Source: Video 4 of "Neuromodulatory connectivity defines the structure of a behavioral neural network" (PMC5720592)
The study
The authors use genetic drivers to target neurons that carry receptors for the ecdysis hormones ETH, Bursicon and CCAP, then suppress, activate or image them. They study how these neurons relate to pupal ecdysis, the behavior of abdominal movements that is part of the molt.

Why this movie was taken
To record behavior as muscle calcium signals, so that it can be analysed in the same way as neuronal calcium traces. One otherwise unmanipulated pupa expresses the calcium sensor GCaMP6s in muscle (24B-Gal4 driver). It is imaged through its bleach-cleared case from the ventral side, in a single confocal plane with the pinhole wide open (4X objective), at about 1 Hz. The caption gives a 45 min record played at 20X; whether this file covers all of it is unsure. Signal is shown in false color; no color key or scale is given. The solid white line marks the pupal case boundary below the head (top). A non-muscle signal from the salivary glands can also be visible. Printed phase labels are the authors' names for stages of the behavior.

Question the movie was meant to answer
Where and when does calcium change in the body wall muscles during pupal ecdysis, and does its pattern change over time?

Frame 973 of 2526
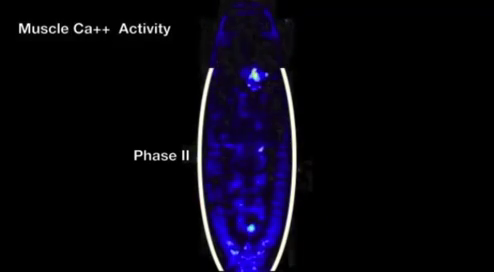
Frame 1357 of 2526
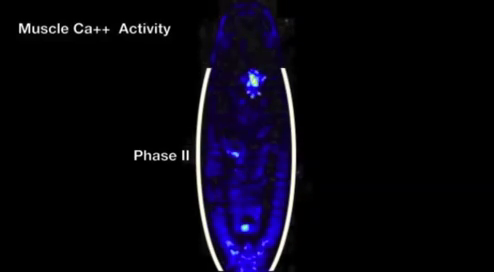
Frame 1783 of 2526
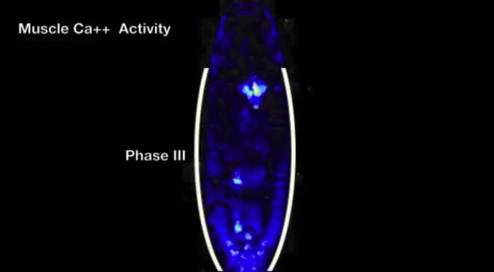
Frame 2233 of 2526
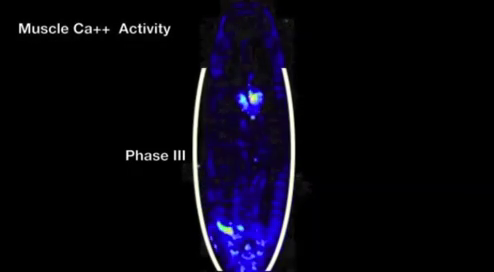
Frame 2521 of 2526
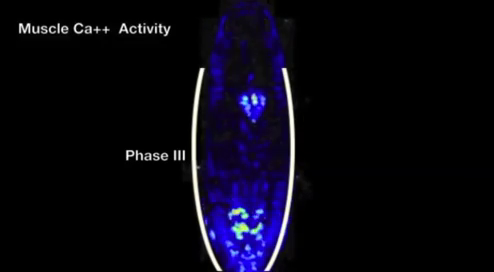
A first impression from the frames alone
The whole animal may creep rearward in the case through late Phase II and Phase III, rather than only compacting. Seen: the compact anterior signal moves steadily back from the head boundary between about 1081 and 2521. Over the same period the rear muscle groups that fire together also lie further back (compare 1153, 1585, 1945, 2305, 2521) and end up next to the fixed tail speckles. Both ends appear to move the same way by a similar amount. The notes read the gland drift as compaction, but compaction alone should bring the two ends closer together. Inference: front-to-rear bouts may ratchet the pupa toward the rear of the case after head eversion, making room for the head and appendages, or the abdomen may extend backward while the gland sinks into the thorax.

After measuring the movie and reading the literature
Fly pupa seems to shift backward and shorten
In one imaged fly pupa, a landmark near the head moves backward inside a motionless case after the head has popped out, the rear muscle activity moves back by less than half as much, and so the body appears to slide back and shorten at the same time.

What could not be tested comes first. In Video 4 no cuticle is visible, and muscle rows cannot be assigned to segments, so body length and rear position are only estimated, in one pupa. Automatic edge finding in brightfield did not confirm the retreat: in four pupae it gave no movement or the opposite sign.

During pupal ecdysis the fly lifts its abdomen, leaving an air pocket at the rear of the case, swings, everts its head, and continues with front-to-rear contractions. The first reader proposed that the whole animal then creeps backward.

The case itself holds still: head rim and tail speckles stay within 0.1 px after eversion, while the drawn outline drifts. Against that reference, the gland below the head goes back 22 px between about frames 1100 and 2520, and a template track agrees. This part is firm. The rear edge of active muscle also moves back, at 7.2 against 17 px per 1000 frames for the gland, over 19 events. The dark gap behind the abdomen closes, although brightening could fill it, and the tip itself could be followed for only 4 px before it was lost; the few later tip readings are not further back. So the ends do not move by a similar amount. The best reading is a rearward shift plus about 10% shortening; compaction toward an anchored rear end remains possible.

Movement seems to come in steps: 13 of 15 active intervals carry the gland rearward, against 5 of 16 quiet windows. But two active intervals went forward, one quiet window moved 3.8 px, and a frame-wise test gave p = 0.28. Cause is untested: nothing here measures force or shows that the bouts push the body.

In brightfield a clear space grows, by eye, at the head end of four of seven pupae that everted: both of Video 8 and the controls of Videos 9 and 3. Patch tracks there gave only 0 to 8 px at the front.

The source paper names the rear air pocket and the front-to-rear contractions, but the passages and Figures 4 and 5 do not measure position. The nearest paper I opened, PMC8331185, describes compaction and leg extension and says the pupa keeps a fixed position. What is left as new is a number for a slow net shift in one animal. The classical papers were not accessible and PMC5319339 was not opened, so it may be familiar. The result is modest.

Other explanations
1) Compaction only, toward a fixed rear end, no tip displacement (12%). For: length falls; direct tip displacement is just 4 px. Against: rear active edge +10 px over 19 events. Even so, with a fixed rear end the midpoint would still move back, so creeping and rear-anchored compaction differ only in degree here.

2) Gland sinks inside the thorax while the abdomen extends backward (15%). For: the gland is internal and changes shape; no cuticle is visible in Video 4; the automatic brightfield edges did not confirm retreat. Against: the clear space at the head end grows by eye in 4 of 7 brightfield pupae.

3) Stage or outline drift (under 2%). Against: reference shift 0.1 px or less.

4) Different segments fire late, or the rear brightens. Could explain part of the rear shift and the filled gap; rows at 1151 and 2306 cannot be matched. Does not explain the gland.

5) Legs and wings lengthen over the ventral abdomen and hide anterior muscles. Probably also true (PMC8331185 reports leg extension); contaminates the anterior abdominal boundary, does not explain the gland.

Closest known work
Nearest opened: PMC8331185 (passages), muscle calcium imaging through the puparium. Same: P3 as posteriorly directed contractions turning into backward peristalsis, anterior compaction, realignment of the body, leg lengthening. Differs: it states that the pupa maintains a fixed position and orientation during movement, and the passages read report no net rearward shift. Left as new: numbers for a slow net rearward shift with shortening in one pupa. 
PMC4581697 (opened in passages): phase timing, bubble translocation, head eversion; no displacement in those passages. 
PMC2942807 (opened in passages): posterior bubble, head eversion, leg elongation; no displacement in those passages. 
PMC5319339 (NOT opened; found): blow fly X-ray time-lapse inside the puparium; may well show it. 
Robertson 1936, Bainbridge and Bownes 1981, Zdarek and Friedman 1986 are cited in the papers read, were not available, and may describe withdrawal from the front of the case.

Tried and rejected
Drawn outline as a ruler: drifts. First active-area 95% row: pinned at 240-242 px by static tail speckles, uninformative; replaced by a baseline-subtracted measure. Brightfield half-level front edge: gave no retreat or the opposite sign in all four pupae measured; I judge that it follows the grey-to-white change of the head, but it is a negative result. Brightfield patch tracking: small front values (0 to +8 px), some patches lock to fixed features; failed for memory before Video 9. Frame-wise circular-shift test: p = 0.28. Event-averaged tip trace: noisy, no clear net step. Matching muscle rows to segments by eye: ambiguous. Every fifth frame only, so fine wave timing was not tested.

